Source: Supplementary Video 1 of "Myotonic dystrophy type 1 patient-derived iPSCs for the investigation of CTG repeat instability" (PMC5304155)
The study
Myotonic dystrophy type 1 (DM1) is caused by expanded CTG repeats in the gene DMPK. The authors make induced pluripotent stem cells (iPSCs) from three adult patients, differentiate them into cardiomyocytes, neurons and myocytes, and measure CTG repeat lengths in undifferentiated and differentiated cells.

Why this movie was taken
It is part of the basic description of the cardiomyocyte differentiation. It shows live cells of clone Pt-1B, made with episomal vectors from the peripheral blood of DM1 patient 1, on day 20 of cardiomyocyte differentiation. The cells are grown as embryoid bodies (three-dimensional cell aggregates). It is a single panel of transmitted-light imaging with no fluorescent marker; the aggregates look dark against a pale background. No control line is shown. Frame interval, playback speed, magnification and scale are not stated, and no clock or scale bar is visible in the first and last frames.

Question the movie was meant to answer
What do the living aggregates look like on day 20 of cardiomyocyte differentiation, and what, if anything, do they do over the recording?

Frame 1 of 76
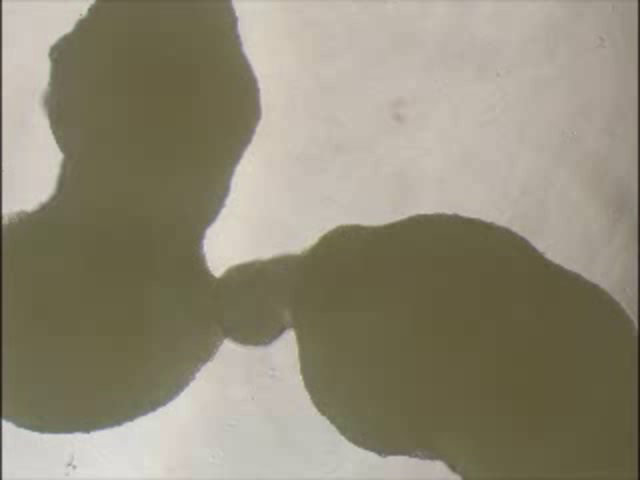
These embryoid bodies are aggregates of patient-derived cells that, by day 20 of the protocol, should include cardiomyocytes, probably mixed with non-muscle cells. In other iPSC-derived cardiac tissue, immature cardiomyocytes fire spontaneously: each action potential admits calcium through L-type channels, the sarcoplasmic reticulum releases more, and sarcomeres shorten. Gap junctions pass the excitation between neighbours, and adhesion junctions transmit the force, so a whole aggregate can twitch together. The DM1 mutation lies in the untranslated end of DMPK; its repeat RNA traps MBNL splicing regulators and can disturb cardiac conduction in patients, but transmitted light cannot show repeat length or splicing. The recording can test whether this tissue moves by itself, and whether joined aggregates move together.

Here the aggregates are compact and cohesive, with mostly smooth, continuous margins, and thick enough to block most of the light, so single cells and sarcomeres cannot be resolved. Their lobed, waisted outlines suggest that smaller bodies have fused. A small, thinner nodule, which lets more light through, bridges two large masses; it could couple them mechanically, and electrically if it contains connected cardiomyocytes. One still cannot distinguish relaxed from contracted tissue, so this outline serves only as the reference for later movement.

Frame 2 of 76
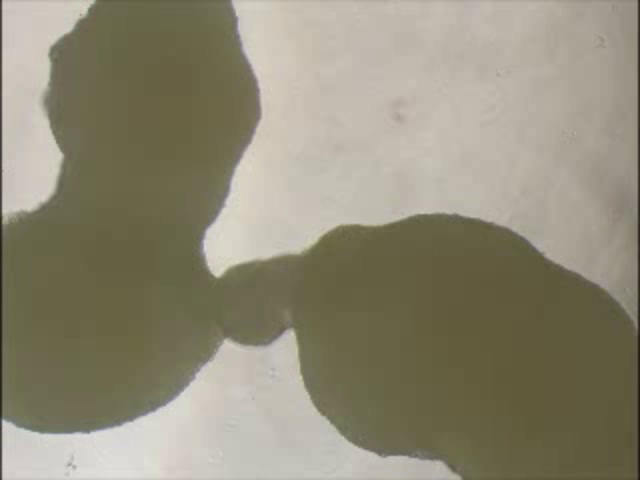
The embryoid bodies show no mechanical change here, but this says little about their physiology. The large masses, the thinner nodule between them and the narrow junctions on either side of it keep exactly the same outline and position, and the small tonal differences inside the opaque tissue are compression, not thickening or contraction. The second image is effectively the first one shown again, so no new moment of the tissue has been sampled.

Cardiomyocytes resting between beats, with calcium pumped back into the sarcoplasmic reticulum and out of the cell, would look like this. So would tissue that does not beat, or tissue with a few contracting cells too weak or too deep to move the margin. Because the frame interval is unknown and the image is repeated, this pair cannot separate these possibilities, give a beat rate, or show whether the tissue drifts. It only fixes the outline against which a later pull at the margins or the nodule can be judged.

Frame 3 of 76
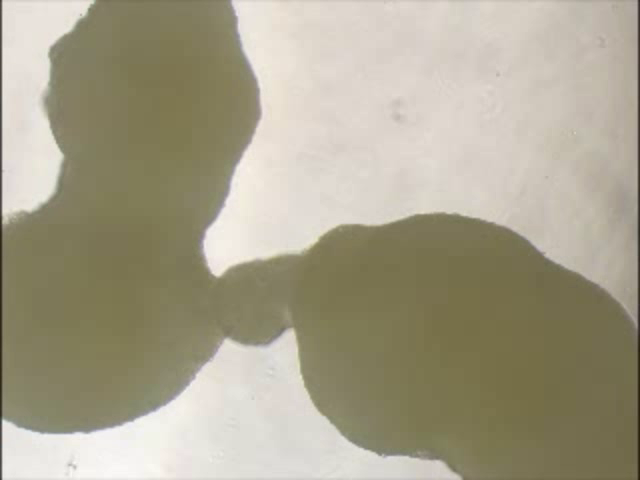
The embryoid bodies again show almost no mechanical activity: the lobed margins of the large masses, the thinner nodule and its narrow attachments hold their shape and position to within a very small upward shift. The tissue looks paler, but the empty medium brightens with it, so this is a camera exposure or lamp change, not thinning or relaxation of muscle. A contraction would instead pull some margins inward or tug on the nodule, because packed living tissue keeps nearly constant volume and must change shape when its sarcomeres shorten.

Any cardiomyocytes here are therefore either between beats, not beating, or pulling too weakly to deform the surrounding mass. This is the first interval that samples the tissue at a new moment, and since the time between frames is unknown it does not choose among these. Movement of the outline, not brightness, remains the usable sign of contraction.

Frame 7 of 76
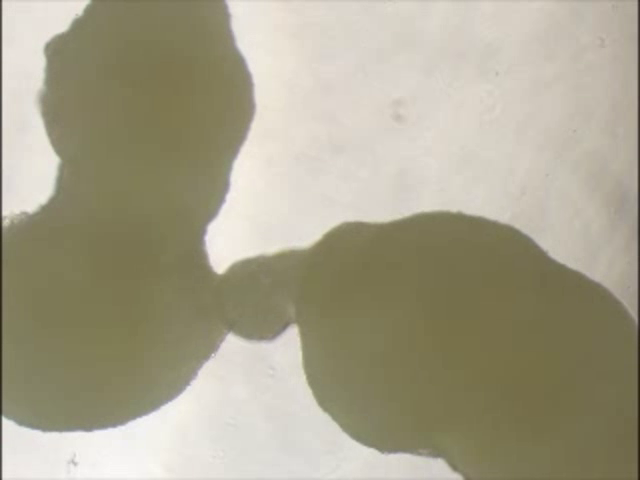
The fused embryoid bodies now start to move, and the movement looks mechanical and internally driven, the first sign consistent with contraction. The far lobe of the waisted body swings away from the neighbouring aggregate in two similar steps, while its waist margin beside the nodule shifts slightly the other way, so the body tilts or bends instead of simply sliding. The nodule and the adjoining edge of the other mass are displaced toward that mass and lifted, with attachments intact, and the mass itself rises a little. Most specks in the background stay put, which argues against stage drift; one just below the waisted body rises with it and may be stuck to it.

The lobe keeps nearly the same width as it swings, so it is probably being carried by shortening elsewhere, perhaps near the waist or out of view. Cardiomyocyte sarcomeres, triggered by a calcium rise, are the likely motor, with cell adhesions transmitting the pull across the junctions. Shared displacement shows mechanical coupling, not electrical coupling. Fluid flow could also nudge loose aggregates; a return followed by repetition would favour beating.

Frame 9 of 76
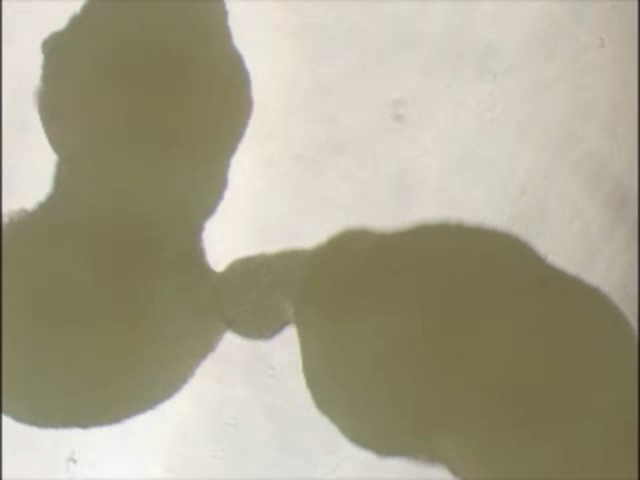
The large embryoid body now drops, the biggest movement so far, while the waisted body is still moving outward. The mass's upper margin, away from the nodule, falls clearly; its lower margin falls less than half as far, and the flank beside the nodule shifts only a little, toward the nodule. The body is therefore swinging downward and also becoming slightly shallower, by about 3%. The falling upper edge is blurred, probably by speed or by tilting out of focus.

The fall carries the mass past the position it held before any movement began, so it is a new excursion rather than a return to rest. Cardiomyocytes shortening within the mass, or a pull from tissue beyond the view, could cause it, and the shallowing fits either real deformation or a roll. The far lobe meanwhile swings further from its neighbour, and the base of the waisted body lifts, while most background specks stay fixed. Each image is shown twice, so the stillness just before the drop is not a pause and the speed of the movement cannot be judged.

The response is now largest in a different body from before, so one shared beat or separate contractile regions remain possible; repetition is still needed.

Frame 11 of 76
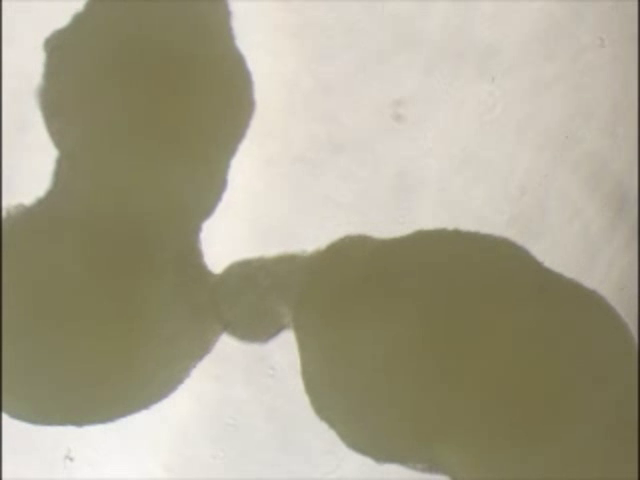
The far lobe of the waisted embryoid body has just turned back, while the rest of the joined tissue is still being displaced, so contraction and relaxation probably overlap in different parts. The lobe moves a little toward its neighbour's side. The base of the waisted body keeps lifting, and its waist, the nodule and the flank of the large mass all shift together away from the large mass's centre, with attachments intact; the waist is now past the place where it started.

The large mass keeps dropping, its upper and lower margins moving together, and its blurred edge becomes sharp, as if the tissue had slowed or tilted back into focus. It now lies well below its starting position, so this movement is not recoil toward rest. It could be late contraction in the mass, a delayed pull from its neighbour, or momentum of a roll.

In cardiomyocytes, relaxation follows when SERCA and sodium-calcium exchange clear cytosolic calcium, cross-bridges detach, and stretched titin, matrix and neighbouring tissue recoil; only the lobe's turn fits that yet. Passive rocking by fluid is still possible until the cycle repeats.

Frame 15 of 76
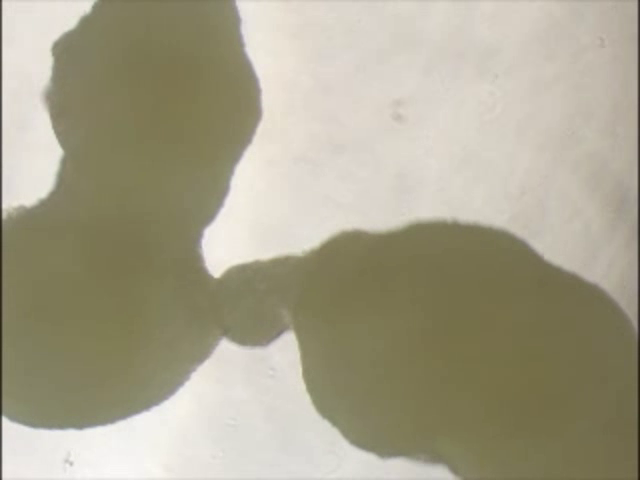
The joined embryoid bodies are now returning toward the positions they held before the movement began, as expected when contracting cardiomyocytes relax. The far lobe leads, moving toward the neighbour's side while the large mass is almost still. Then the large mass swings back up, its upper and lower margins moving the same way and its upper edge blurring again. The lobe finishes within a small distance of where it started, the base of the waisted body sinks, and the nodule drops back with it.

This to-and-fro motion, against mostly fixed background specks, supports rhythmic contraction over drift, though one excursion and return cannot exclude rocking by fluid. As calcium is cleared and cross-bridges detach, stored elastic strain could carry both bodies home. The large mass is only about halfway back while the lobe has already arrived. Its lag could reflect a passive pull through the nodule, slower relaxation, slow conduction or its own later beat; movement alone cannot separate these.

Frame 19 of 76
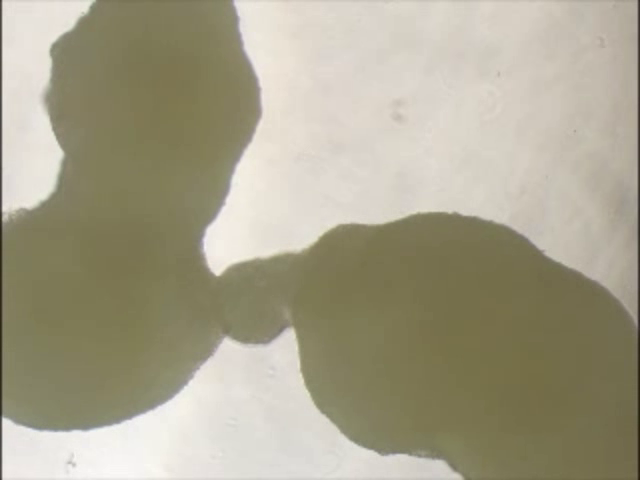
The large embryoid body is completing its return and settling, while the waisted body has nearly stopped. The large mass's upper margin makes one clear step further up, then only a small one, and its blurred edge sharpens as the tissue slows or tilts back into focus. Its lower margin and the flank beside the nodule follow much less, so the body regains the depth it lost while falling, or rolls back; the nodule rises a little with it, attachments intact.

Slowing, with broadening, as the mass regains almost its original position fits cardiomyocytes relaxing as calcium is cleared, with elastic tissue recoiling, but a roll driven by shortening out of view would look similar. Because the large mass keeps moving after the far lobe has stopped, a direct pull from that lobe explains this late motion less well; its own contractile cells or delayed recoil remain possible. The whole tissue comes to rest slightly shifted toward the far lobe's end, so the return is close but not perfect. A full repeated cycle is still needed.

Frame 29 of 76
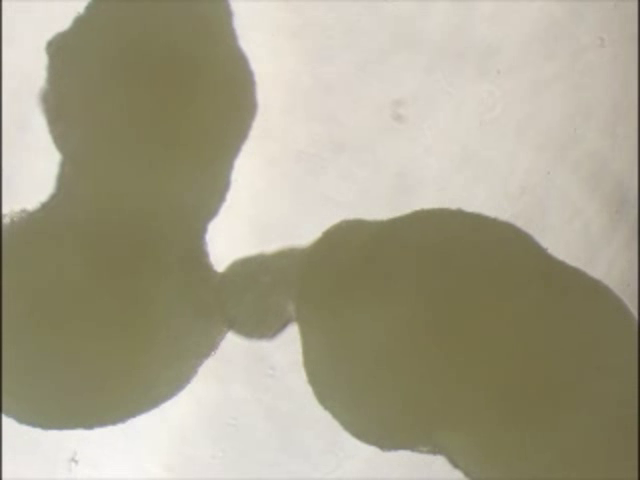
The embryoid bodies rest through most of this interval, then begin a new movement that repeats the first one, the best evidence so far for beating. After a long quiet hold, with only a slow creep of the large mass, the far lobe again swings away from its neighbour, while the waist margin, the nodule and the adjoining edge shift toward the large mass. That mass and the nodule also rise together with little narrowing, and most background specks stay fixed. Rocking by fluid would be expected to die away rather than pause and restart in the same pattern.

Cardiomyocytes probably rested, with cytosolic calcium low, then fired again and shortened, with intact junctions passing on the force. The tissues move in the same sampled step, so who leads is unresolved.

Both swings start from rest, so the outward swing is probably contraction and the lobe's later advance relaxation. One recurrence does not establish a regular rhythm.

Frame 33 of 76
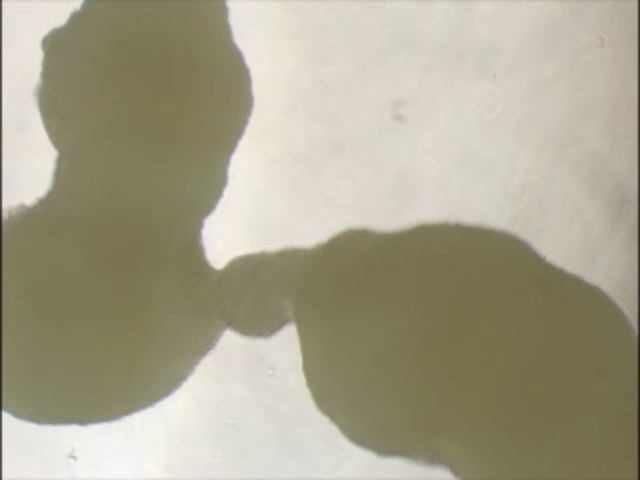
The embryoid bodies are repeating the second stage of their earlier movement: after the far lobe begins its outward swing, the large mass drops. Its upper margin makes a small step, then a larger one with the same edge blur as before, while its lower margin falls only about half as far, so the body becomes slightly shallower, by about 3%, or rolls as well as swinging. The waist and nodule, which had been pushed toward that mass, shift back the other way with attachments intact.

The recurrence of lobe first, then large mass, about four frames apart as before, makes cardiomyocyte beating likelier and independent pacemakers running at different rates less likely. Conduction delay, a slow mechanical pull or uneven contraction within a single beat could each give this order.

The mass again falls well past its resting position while the far lobe is still edging outward, so the fall belongs to the active part of the beat and is not recoil. Whether the mass is shortening itself or being moved by tissue elsewhere is open, because outlines report neither calcium nor sarcomere length.

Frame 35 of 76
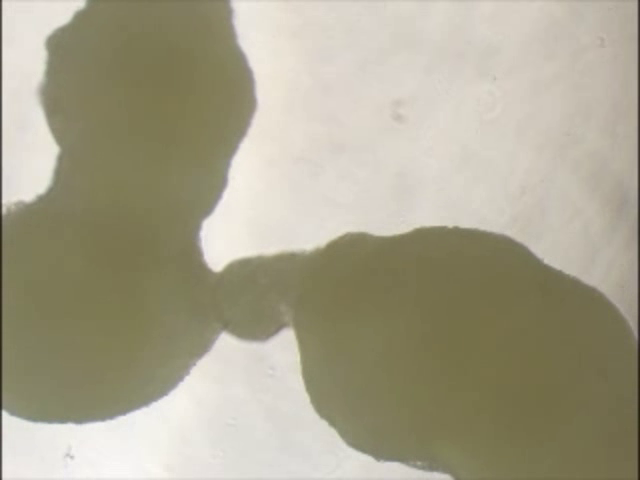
The joined embryoid bodies have reached the turning point of the second beat, with parts of the waisted body moving in different phases. Its far lobe has reversed and swings back toward the neighbour's side, probably an early sign of relaxation there, while its base is still lifting. The waist margin shifts further from the large mass's centre, past its resting place, and the nodule drops with its attachments intact. The large mass continues downward and its upper edge sharpens, as it did when the lobe first turned back.

Matching this stage, about 24 frames after its first appearance, strengthens the case for cardiomyocytes firing repeatedly, though the unknown frame interval prevents a beat rate. As calcium falls and cross-bridges detach, stored elastic strain could bend the lobe back, while cells nearer the base may still be shortening or the body may simply be rotating. The large mass began falling before the lobe reversed, so one simultaneous recoil is unlikely; regional differences in timing or mechanical lag could explain the order. Most background specks stay fixed. One below the waisted body has risen with its lower margin in step and by a similar distance, so it is probably stuck or tethered to the tissue.

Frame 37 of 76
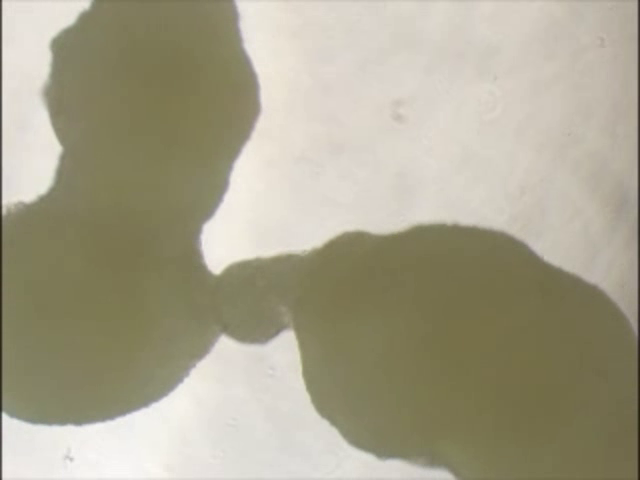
The joined embryoid bodies have entered the fourth stage of the repeated sequence, in which the large mass reverses while the waisted body continues its probable relaxation. The far lobe swings further toward its neighbour's side with little change in width, and the large mass rises slightly, upper and lower margins together. As before, the lobe turned back first and the mass followed, which supports recurring cardiomyocyte beats with a stable order over chance rocking.

The nodule drops slightly with the lower margin of the waisted body, in the opposite direction to the rising mass, with its attachments intact. A simple upward tug through the nodule therefore explains the rise poorly. The joined tissue could instead be pivoting near this junction, or the large mass could be moving by its own contraction or recoil. Outlines alone cannot show whether its cardiomyocytes receive electrical excitation from the waisted body.

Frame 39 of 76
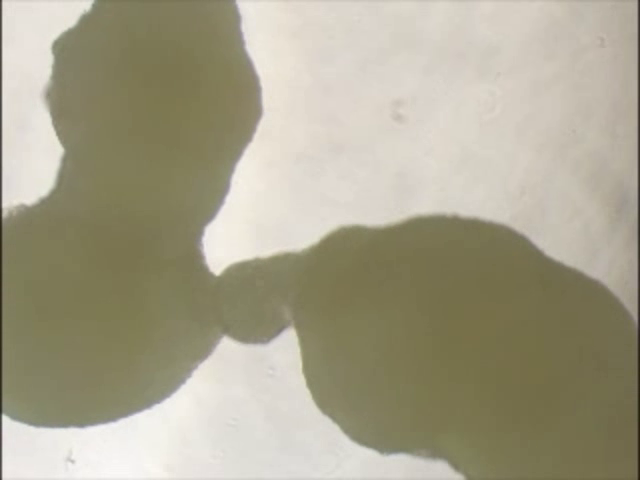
The large embryoid body is now making the main upward swing of the repeated cycle, while the waisted body is close to finishing its probable relaxation. After one unchanged image, which may be a duplicate and so says little about speed, the large mass's upper margin rises clearly. Its lower margin rises about half as far, and the flank beside the nodule hardly moves. The body therefore probably hinges near that junction and also rolls or broadens a little.

The far lobe advances only slightly and the nodule is almost still, attachments intact. A pull through the nodule is thus an even weaker explanation, and force from within the large mass or beyond the view is likelier: either elastic recoil as its cardiomyocytes clear calcium, or their own late shortening. Outlines cannot decide between these. The same swing appeared about 24 frames ago, so the stages recur in order and at similar spacing, as repeated beating predicts.

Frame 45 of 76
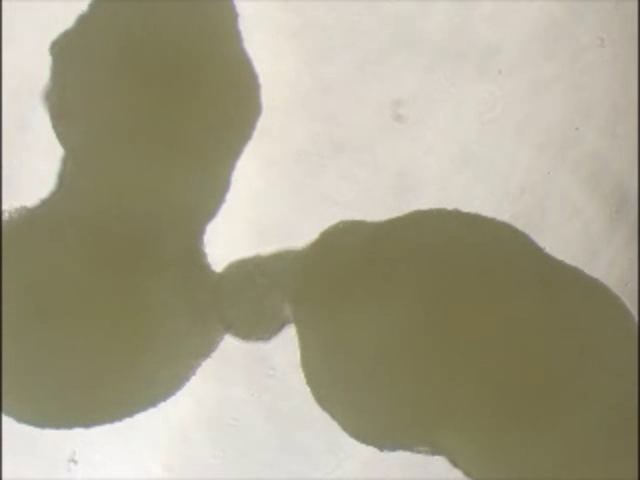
The large embryoid body is coming to rest, probably as its cardiomyocytes finish relaxing. Its upper margin rises in one clear step, then much smaller ones, until it almost holds still while the edge sharpens. The lower margin rises a little over a third as far, so the body broadens or rolls slightly, and the nodule lifts a little with its attachments intact. The waisted body is almost motionless.

Slowing to a hold is what elastic recoil, damped by the tissue and surrounding fluid, would produce once calcium has been cleared and most cross-bridges have detached. In the previous cycle the same settling led into the long quiet hold, so this swing seems to carry the mass back to its resting posture. That makes recoil likelier than the late shortening I left open, although motion alone does not measure tension. The posture is regained but not quite the place: all the joined bodies now rest slightly further toward the far lobe's end than before the beat, by about a sixth of the mass's drop, while most background specks have not moved. The tissue may slip or roll a little on the dish with each beat. If it is beating regularly, another long rest should follow before the far lobe swings out again.

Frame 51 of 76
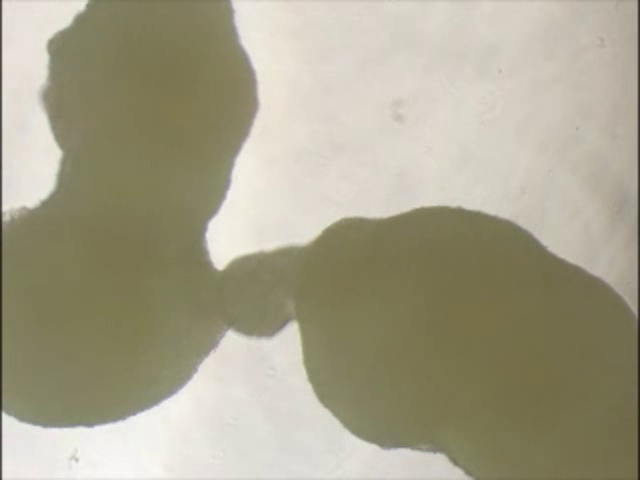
The embryoid bodies rest and then start a third beat, as the previous note predicted if the tissue is paced regularly. Their outlines hold, apart from a slow creep, from the end of the last swing until the final step, when the far lobe again swings away from its neighbour, the waist margin and nodule shift toward the large mass, and that mass rises slightly while most background specks stay fixed. This onset comes about 22 frames after the last one, close to the spacing of about 24 seen at other stages, so a repeating intrinsic pacemaker is now much likelier than fluid rocking.

The rest is mechanical, probably not electrical. In other iPSC-derived cardiomyocytes the inward-rectifier potassium current that would hold the membrane at rest is almost absent (PMC4315032), and membrane currents and calcium cycling together drive automaticity (PMC13466060), so the membrane drifts back to threshold between beats; the same probably happens here, unseen. The parts move in the same sampled step, so the pacemaker's location and any electrical link through the nodule remain unresolved.

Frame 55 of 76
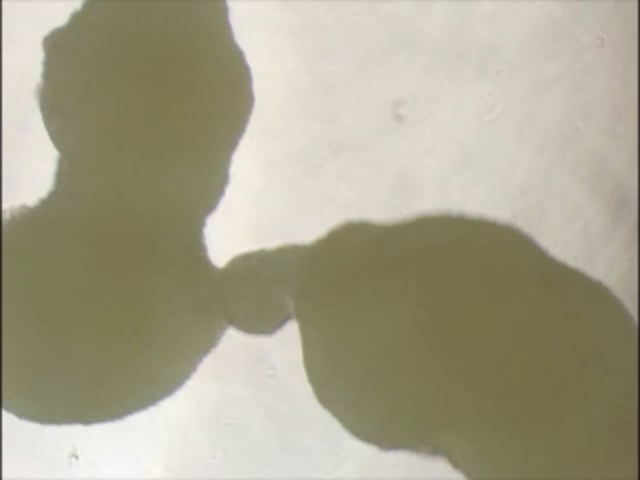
The joined embryoid bodies are carrying the third beat through its usual sequence: the far lobe continues outward in two small steps, and the large mass drops only with the second. Its upper margin falls clearly and its edge blurs again, while its lower margin follows much less, so the body rolls or becomes shallower. The waist draws slightly back from the mass, attachments intact.

The mass fell about four frames after the lobe's onset in both previous beats too. Such a stable delay is expected if one cardiomyocyte pacemaker drives both regions, or if one region's contraction deforms the other, and is unlikely if two unlinked pacemakers happened to coincide. It cannot be read as DM1-related slow conduction. Cardiomyocyte monolayers from one DM1 patient with cardiac disease did conduct slowly, while those from an asymptomatic patient did not (PMC7844414), but here mechanical lag would look the same, and there is no time scale or control. Onsets and falls recur 22 to 24 frames apart, within the limits set by the paired images.

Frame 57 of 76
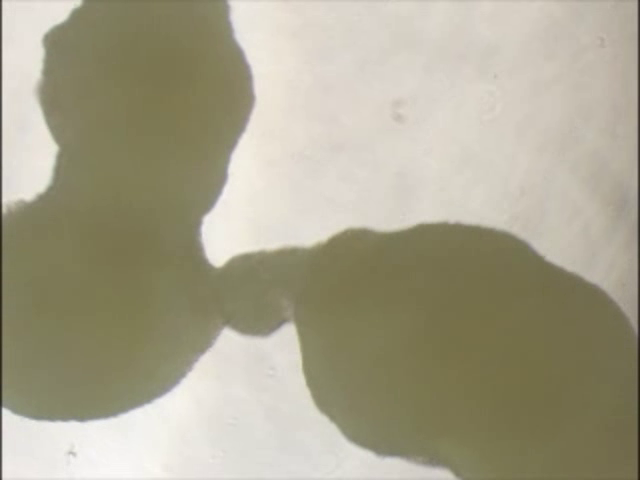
The joined embryoid bodies are at the turning point of the third beat, and contraction and relaxation probably overlap in different parts. After one unchanged image, the large mass drops further and its upper edge sharpens, its lower margin now falling almost as far, so the mass mainly moves bodily at this stage. The far lobe has stopped swinging outward, while the waist shifts further from the mass's centre and the nodule stays attached.

The whole waisted body lifts: its base, its shoulder and the far lobe all rise, the shoulder most. Because the lobe rises by about as much as the lower margin, this looks like tilting or carrying of the body, with little sign of lengthwise shortening.

A similar stage appeared 22 frames ago. A nearby speck again rises with the lower margin of the waisted body, so it is probably attached to the tissue. The recurrence supports a stable beat pattern, probably set by spontaneously firing cardiomyocytes, but cannot show which region is electrically excited first.

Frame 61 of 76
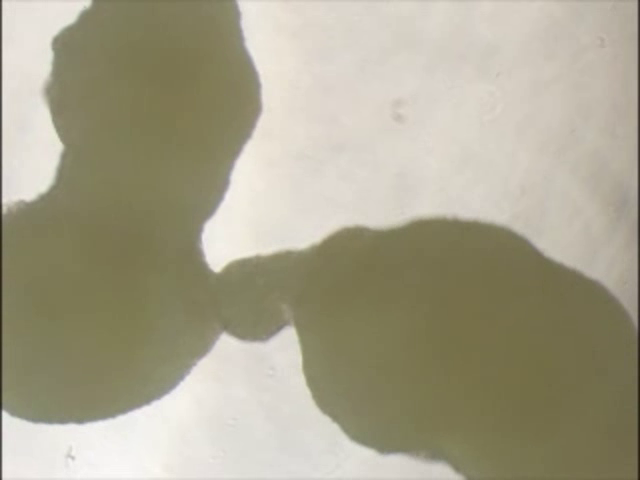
The waisted body is now clearly on its way back in the third beat, probably as its cardiomyocytes relax, and the large mass reverses after it. The far lobe swings toward its neighbour's side in two similar steps with its width unchanged, while the large mass stays nearly level through the first step and rises only with the second. This order matches the previous beat, with the mass turning up 24 frames later, within the 22 to 24 already seen.

The lower margin of the waisted body and the attached nodule drop, undoing their recent lift, and the lobe's bulge on the neighbour's side drops by a similar amount. The body is thus mainly rotating back rather than lengthening, as expected if it had tilted during the contraction.

As in the last beat, the nodule descends while the mass rises, fitting a pivot near their junction with recoil or delayed contraction inside the mass. The motion does not show whether excitation crosses the nodule.

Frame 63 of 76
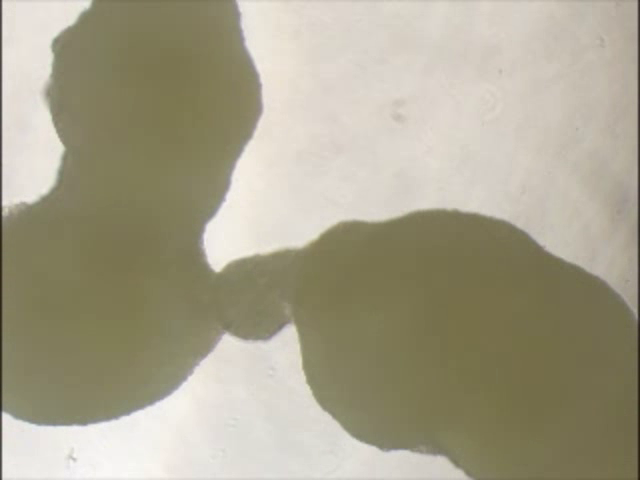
The large embryoid body is probably recoiling toward its resting posture as its cardiomyocytes clear calcium and cross-bridges detach, in the main return swing of the third beat. After one unchanged image, its upper margin rises clearly and its lower margin a little under half as far, while the flank beside the nodule hardly moves. The far lobe advances only slightly and the nodule is nearly still, its attachments intact, so the waisted body is again close to finishing its return.

The same uneven rise has now appeared in three beats at 24-frame spacing. Such similar returns suggest that each beat loads the same elastic tissue in much the same way, with the mass hinging near the nodule and rolling. Late active shortening could repeat just as faithfully, so the recurrence strengthens the case for regular beating more than the case for recoil. If the cycle holds, the mass should next slow and rest.

